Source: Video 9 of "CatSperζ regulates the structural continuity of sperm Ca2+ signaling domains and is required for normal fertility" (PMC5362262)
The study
CatSper lets calcium into the sperm tail (flagellum). The authors made mice lacking CatSperz (Tex40), the gene for a CatSper-associated protein, CatSper zeta, and test what its loss does to the channel, sperm movement and male fertility.

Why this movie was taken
It is part of tests relating calcium entry to tail movement. Mouse epididymal sperm were exposed to 20 µM A23187, a calcium ionophore, for 10 min to give a transient calcium pulse, washed, incubated in capacitating medium (HTF) for 5 min, tethered to fibronectin-coated glass and filmed in HEPES-HTF within the next 5 min at 37°C. Two panels: A (left), heterozygous CatSperz+/- sperm, the control; B (right), CatSperz-/- sperm. Images are greyscale with no fluorescent marker. The caption gives 1 s movies, video rate 100 fps (1/2 speed); no clock is printed and no scale is given. Another movie shows 30 min after the wash.

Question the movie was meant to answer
How do the tails of tethered sperm of each genotype move about 5 min after an ionophore-induced calcium pulse?

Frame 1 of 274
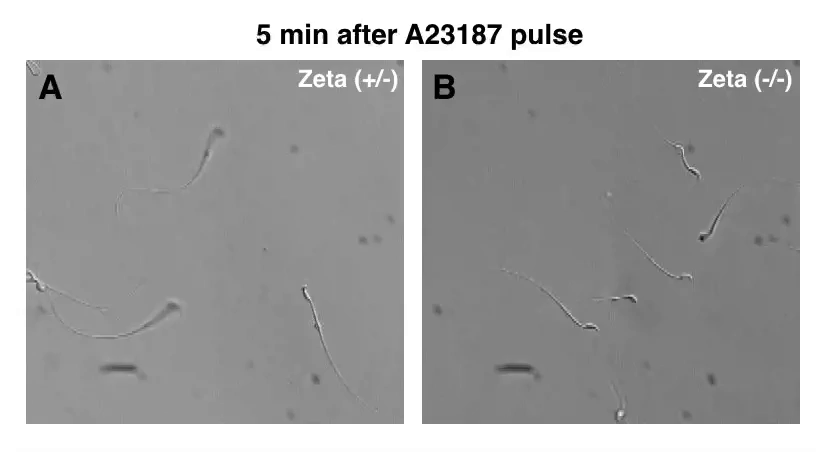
Each mouse sperm is a hooked head and a long flagellum, whose axonemal dyneins slide microtubules against one another to bend the tail. The mitochondria-wrapped midpiece lies next to the head, and the principal piece beyond it carries CatSper. During capacitation, alkalinization normally opens CatSper; the calcium that enters makes bending deeper and more asymmetric, which is hyperactivation. CatSper zeta belongs to this channel complex, so its loss could weaken calcium entry or its organization along the tail. A23187 carries calcium across membranes without the channel. In other mouse sperm work, a high ionophore load stops the tail, and vigorous beating returns after washing, even without CatSper1. The experiment therefore asks whether mutant tails can respond when calcium is supplied by another route.

Both genotypes have intact-looking heads and tails. Two control flagella hold long, smooth curves, while another is nearly straight. Most mutant tails in view are straight or gently arced, but one has a sharp bend some distance behind the head. Several tails fade as they leave the focal plane, so apparent shortness need not be real. A single frame cannot separate a beating tail from a rigid one; any arrest or recovery of motility must be judged from the frames ahead.

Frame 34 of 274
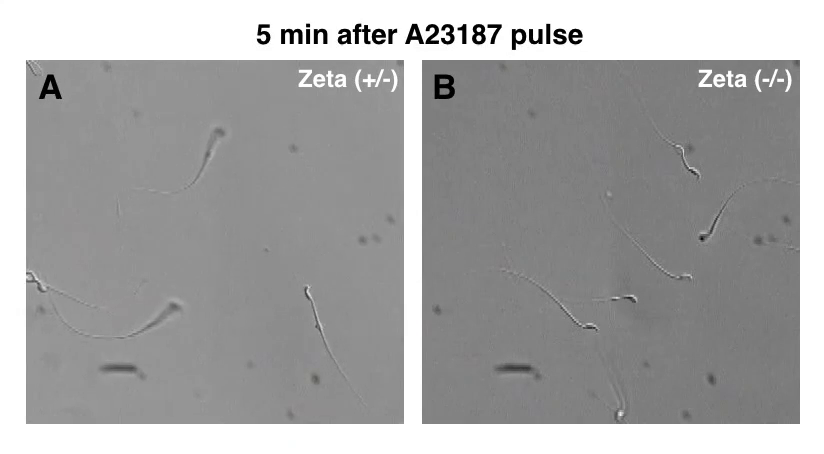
The flagella cannot yet be called arrested, because almost no recorded time has passed. Both panels show a held picture until about frame 31; only then do the controls start to play, while the mutants stay a still. In the few control frames available the sperm shift slightly together and their tails keep their long curves, but this covers about 0.05 s. In another tethered mouse preparation a beat takes about 0.14 s (about 7 per second) [PMC8159377], so even an active tail would have finished only part of a stroke. The faint distal tails emerging in the mutant panel are the same picture rendered better, not movement, which supports the earlier caution about apparent shortness.

If beating proves absent, calcium overload is the leading explanation, because A23187 bypasses CatSper and so should affect both genotypes. In other work mouse sperm become motionless in A23187 and recover once it is removed, but sperm lacking the calcium pump PMCA4 do not recover [PMC5024339]. Five minutes after the wash, the cells may still be exporting the load.

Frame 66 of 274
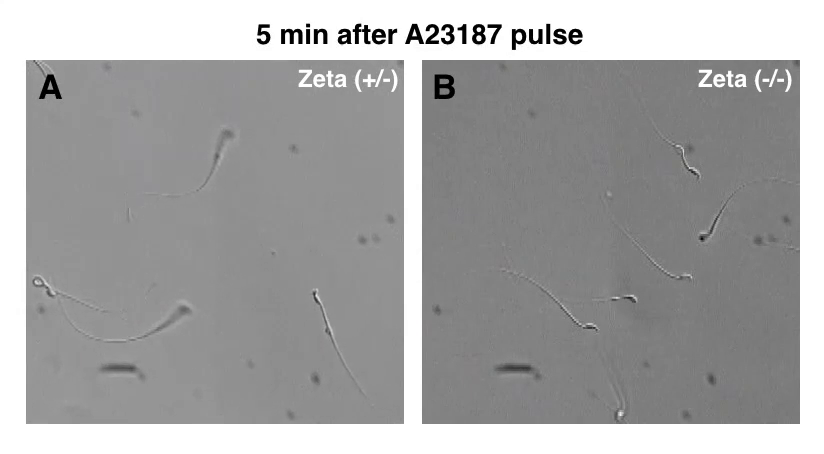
The control flagella are arrested: about 0.6 s of their recording has now played and no bend has started or travelled along any tail. All control sperm shift together by about two-thirds of a head length, and a loose particle between the cells moves the same way. This is passive displacement by sample drift or flow, not swimming: thrust from separate sperm would follow their different orientations and require moving bends. The tail with the hooked distal end keeps that hook. The drift also brings a folded control sperm further into view, with a small closed loop beside its head. The loop is probably a midpiece doubled back on itself, though a swollen membrane is possible, and it does not open or close.

At the rate of about 7 beats per second seen in another tethered mouse preparation [PMC8159377], about four beats should have fitted into this time, which argues against a pause between strokes. These controls carry a working copy of CatSperz, so the stillness is probably an effect of the ionophore treatment, with residual high calcium acting on the axoneme. Calcium was not measured, so lasting damage remains possible. The mutant panel is still a held picture and gives no information on movement.

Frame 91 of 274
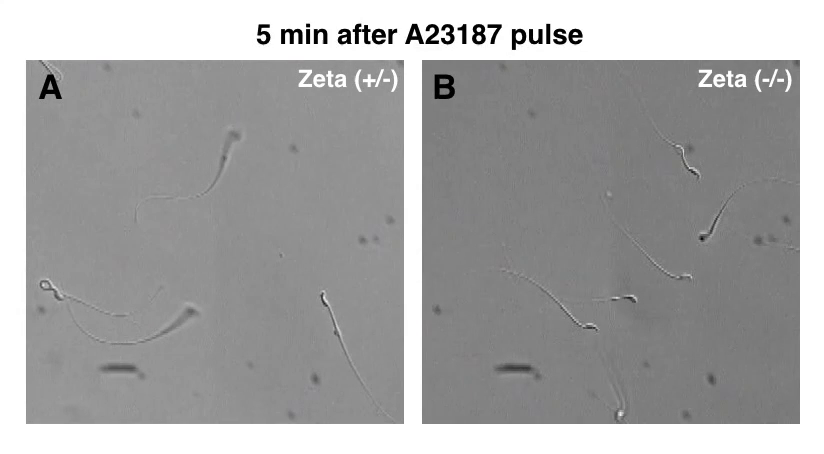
The control flagella stay arrested to the end of their recording, about 1 s in all, with no bend starting or travelling along any tail. Over that second the sperm move together by a little more than a head length, in the same direction as the loose particle between them. Allowing for this shared shift, the outlines of every head and traceable tail fit over one another. Flow past tethered cells should swing the free tails around their heads, so movement of the whole sample fits better than flow, though cells carried along unattached would look similar.

The control tail with the hooked end is now clearer along its length, and its hook is unchanged. An axoneme holding opposite curves in one tail, without passing them on, suggests that dynein activity has stopped alternating between its two sides. The sperm with the loop beside its head also stays folded. Residual high calcium remains the probable cause. A full second, enough for about seven beats at the rate seen in another tethered preparation, makes a pause unlikely, but stillness alone cannot tell reversible arrest from death. The mutant picture is still held, so whether mutant tails share this arrest is not yet shown.

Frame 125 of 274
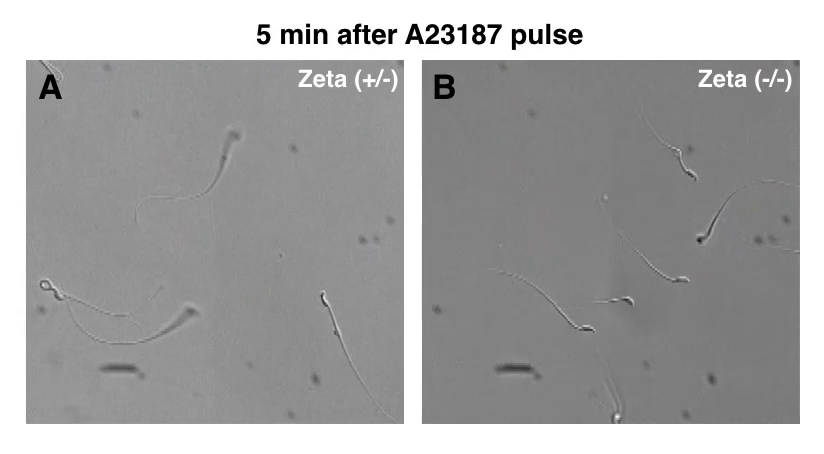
The mutant flagella now get their first test, because their recording has just begun to play and the controls have finished and are held on their last picture. In the first few frames no mutant tail starts a bend. The mutant sperm shift together by about a quarter of a head length, by nearly the same amount whichever way their heads point, and a small particle near the end of one tail goes too. The mutant with the sharp bend keeps both the bend and its angle to the head, so this is passive displacement. Dark specks that sit identically in both panels stay put, so they probably lie in the optics, and the sample itself has moved past them. Faint distal tails fade as the image starts to change, so the apparent shortening does not reflect flagellar activity.

Only about 0.07 s of mutant recording has passed, about half a beat, too little to call the tails arrested. The first impression matches the controls, as expected if leftover calcium holds the axoneme whether or not CatSper zeta is present, but a longer stretch is needed.

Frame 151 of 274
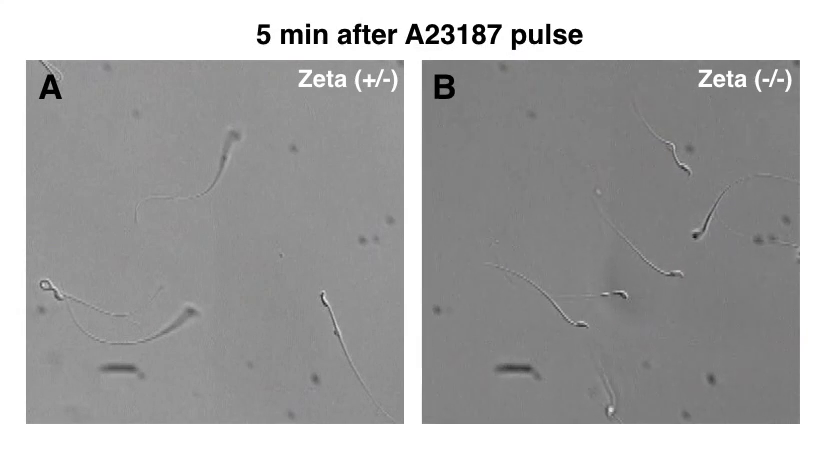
The mutant flagella are arrested: about half a second of their recording has now played and no tail has started or passed on a bend, although three or four beats would have fitted. The mutant sperm have drifted by about two-thirds of a head length as a group, and early on they also shake back and forth by a fraction of a head length about every tenth of a second. That rhythm is close to a flagellar beat, but all the heads shake in step and every tail keeps its angle and curve, so it is vibration of the sample and not cells beating. The faint tail near the edge of the mutant field is better rendered, with no sign of a stroke. The control picture is held throughout.

The mutant's unchanged sharp bend lies about a midpiece length behind the head, so it is probably at or near the annulus, where midpiece meets principal piece. A bend there may be a structural kink, as seen in some epididymal sperm, and is weak evidence for a calcium-held posture. The shared loss of beating, now seen in mutants as it was in controls, is better evidence for inhibition by leftover calcium.

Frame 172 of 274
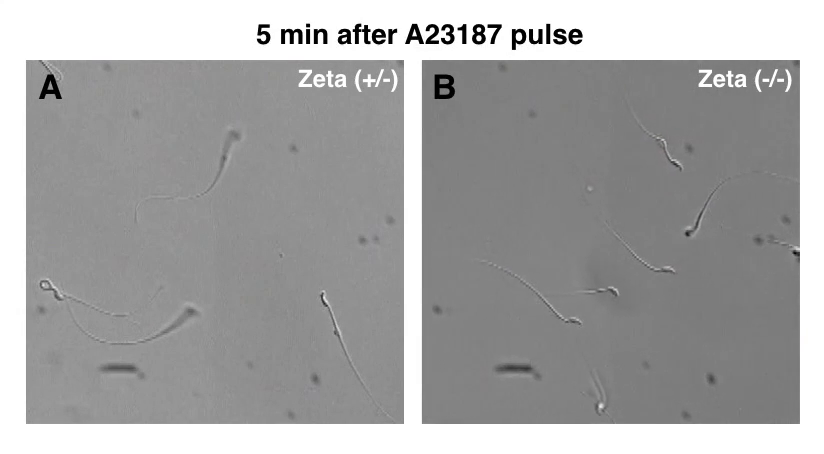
The mutant flagella remain arrested about 0.85 s into their recording. The sperm drift a little further, by about two-thirds of a head length, and all in the same direction although their heads point different ways. The particle near the end of one tail keeps pace with them, so this is still passive movement. Each mutant tail keeps its arc, and the sharply bent one keeps its kink. The same drift brings more of a head into view at the edge of the mutant field, showing that the faint tail noted there belongs to another sperm, also with no visible beat. The control picture is held, so the comparison rests on the second of control recording already seen.

The heads move along with the shared drift but do not roll or rock independently, as they might if weak bending persisted in a distal tail too faint to follow. This makes hidden beating less likely in the mutants, as the steady heads did in the controls. Recovery has not visibly begun in either genotype, so leftover calcium, not yet pumped out, probably still holds the axonemes inactive, with or without CatSper zeta.

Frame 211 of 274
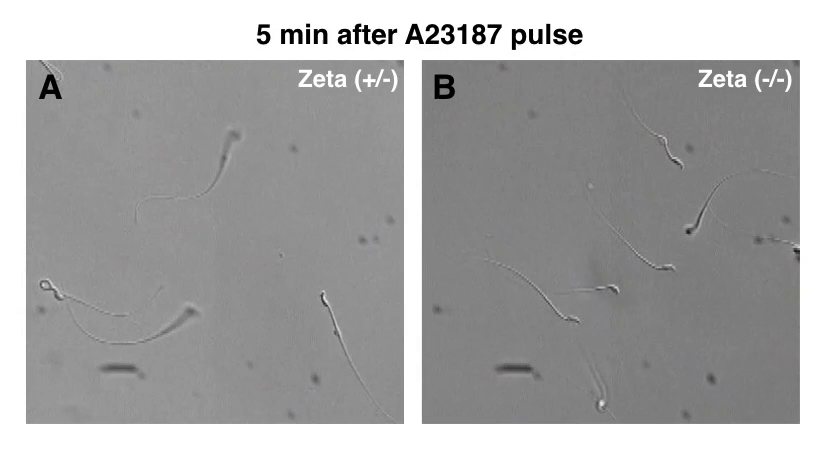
The mutant flagella stay arrested to the end of their recording, which runs out near frame 181 after about 1 s; from then on both pictures are held. No mutant tail has started or passed on a bend, and once the shared drift of a little more than a head length is allowed for, their heads and traceable tails fit over one another, kink included. More of the thin distal principal pieces can now be followed, because a held picture is rendered better. The tail of the sperm at the field's edge appears to continue as a faint curve toward its neighbour's midpiece. The small particle lies at the visible end of another tail and may be attached to it; its steady spacing from the head then suggests that this distal tail did not beat.

Controls and mutants have now each been watched for about a second, one after the other, with the same result. Arrest seems to extend along most of the flagellum, which fits axoneme-wide inhibition by leftover calcium, with or without CatSper zeta. The stillness after the recordings end is a property of the film and adds nothing to this evidence.

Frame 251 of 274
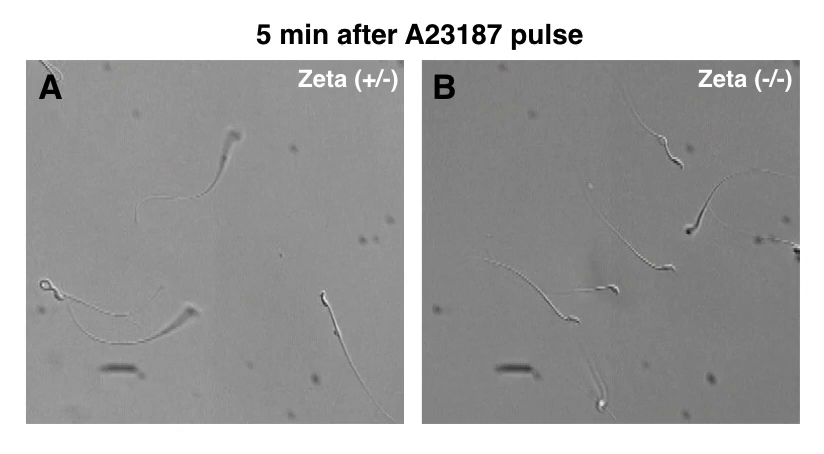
Neither genotype can show a change here, because both recordings have ended and their last pictures are held; the flagella's stillness in this interval is not evidence of arrest. The conclusion rests on the one second already played for each genotype.

The held pictures are still useful for posture. Tails stuck flat to the fibronectin could have looked still, but several sperm of both genotypes run out of focus along their length. Parts of these cells lie at different heights, so sticking to the glass is unlikely to explain every motionless tail.

The controls, which should have working CatSper, showed no visible advantage over the mutants in their second of recording. This fits a block downstream of the channel: probably leftover calcium acting on the axoneme, with restart limited by how fast calcium is exported. Low ATP, perhaps from calcium-loaded mitochondria, remains possible.

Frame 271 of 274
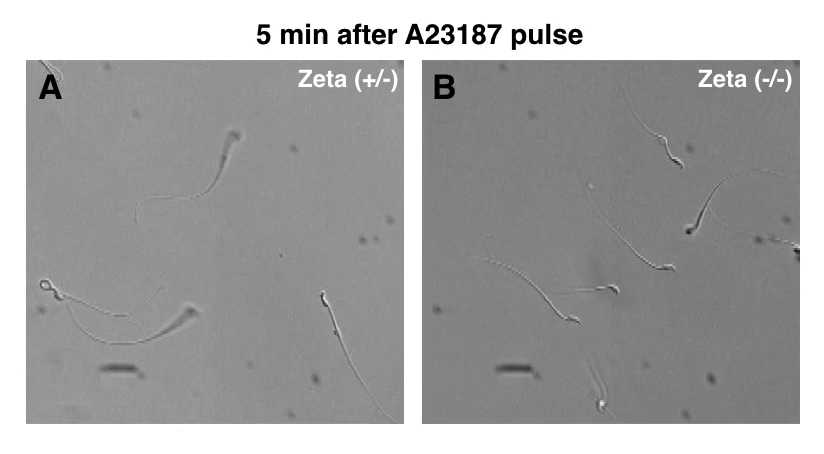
The system shows nothing new as the clip ends on held pictures, so the answer comes from the two recordings already played: about 5 min after the pulse, control and mutant tails are equally still, with no stroke in any sperm that could be followed for about 1 s per genotype.

That equality should be read narrowly. With every axoneme stopped, a difference in how CatSper shapes the beat could not show, so the match says that arrest does not depend on CatSper zeta, not that the protein is unimportant for motility. Ionophore-delivered calcium, still too high for dyneins to alternate normally, remains the probable cause, though this clip has no untreated sperm and no calcium readout. In the companion movie, 30 min after the wash, most sperm in view of both genotypes sweep their tails through wide arcs. Those are different cells, but this makes lasting damage to the whole population unlikely and fits a reversible block that lifts as calcium is exported. In other work, too, mouse sperm stopped by A23187 recover when it is removed, unless they lack the calcium pump PMCA4 [PMC5024339].

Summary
Mouse sperm beat when axonemal dyneins slide microtubules in alternation on opposite sides of the flagellum, and calcium tunes that alternation. CatSper normally admits the calcium along the principal piece; A23187 carries it in without the channel. The clip plays its two panels one after the other: controls in about frames 31 to 91 and mutants in about frames 121 to 181, each probably 1 s, with held pictures before, between and after. In its own second, neither genotype's flagella beat: no tail started or passed on a bend. Control tails kept their long curves and one distal hook, and mutant tails kept their arcs and one sharp kink. In each recording the sperm moved only as a group, by a little more than a head length, and the mutants also shook in step early on; heads and tails kept their shapes, so this was passive movement of the sample. Leftover calcium holding the axonemes inactive is the probable cause, because both genotypes stopped alike. Calcium and ATP were not measured, so energy loss remains possible.

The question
About 5 min after the pulse, tethered sperm of both genotypes do not beat. Every tail that can be followed is still, with no visible difference between CatSperz+/- and CatSperz-/-. Frames 34, 66 and 91 show this for controls, and frames 125, 151, 172 and 181 for mutants; frames outside the two playing stretches carry no information about movement. Another tethered mouse preparation beats about 7 times per second [PMC8159377], so each second should have held several strokes. The movie answers the question clearly for these few cells. In the 30 min movie most sperm of both genotypes beat again, so the arrest is probably reversible for the population, though different cells were filmed. The cause, and what CatSper zeta does in beating sperm, need calcium measurements and comparison of the beats themselves.

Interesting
1. A small swelling lies roughly a midpiece length behind the head in some sperm, and the kinked mutant bends there; one control has a closed loop beside its head, probably a doubled-back midpiece. The swelling could be a retained cytoplasmic droplet near the annulus, creating a weak point; droplets are carried by about 60-70% of epididymal mouse sperm in other work [PMC3796460]. I am moderately sure of the swelling and unsure of its identity. Staining for annulus septins and membrane, with counts in untreated sperm of both genotypes, would test this.

2. Arrested tails hold different shapes, including opposite curves in one control. Dyneins may be locked in place, or the tails may simply be passively curved. I am sure of the shapes but unsure of the mechanism. Deflecting tails with a microneedle and comparing stiffness with ATP-depleted and relaxed axonemes would distinguish these.

3. No traceable sperm escapes arrest, although sperm populations usually vary. The load may exceed every cell's export capacity at this time. Calcium can also stop mouse sperm indirectly: about two-thirds of acrosome-reacted sperm were immotile in other work, and those that stopped had contracted midpieces [PMC11560130]. Confidence is low with so few cells. Calcium, acrosome and viability dyes, an ionophore dose series and tracking the same cells through recovery would test this.

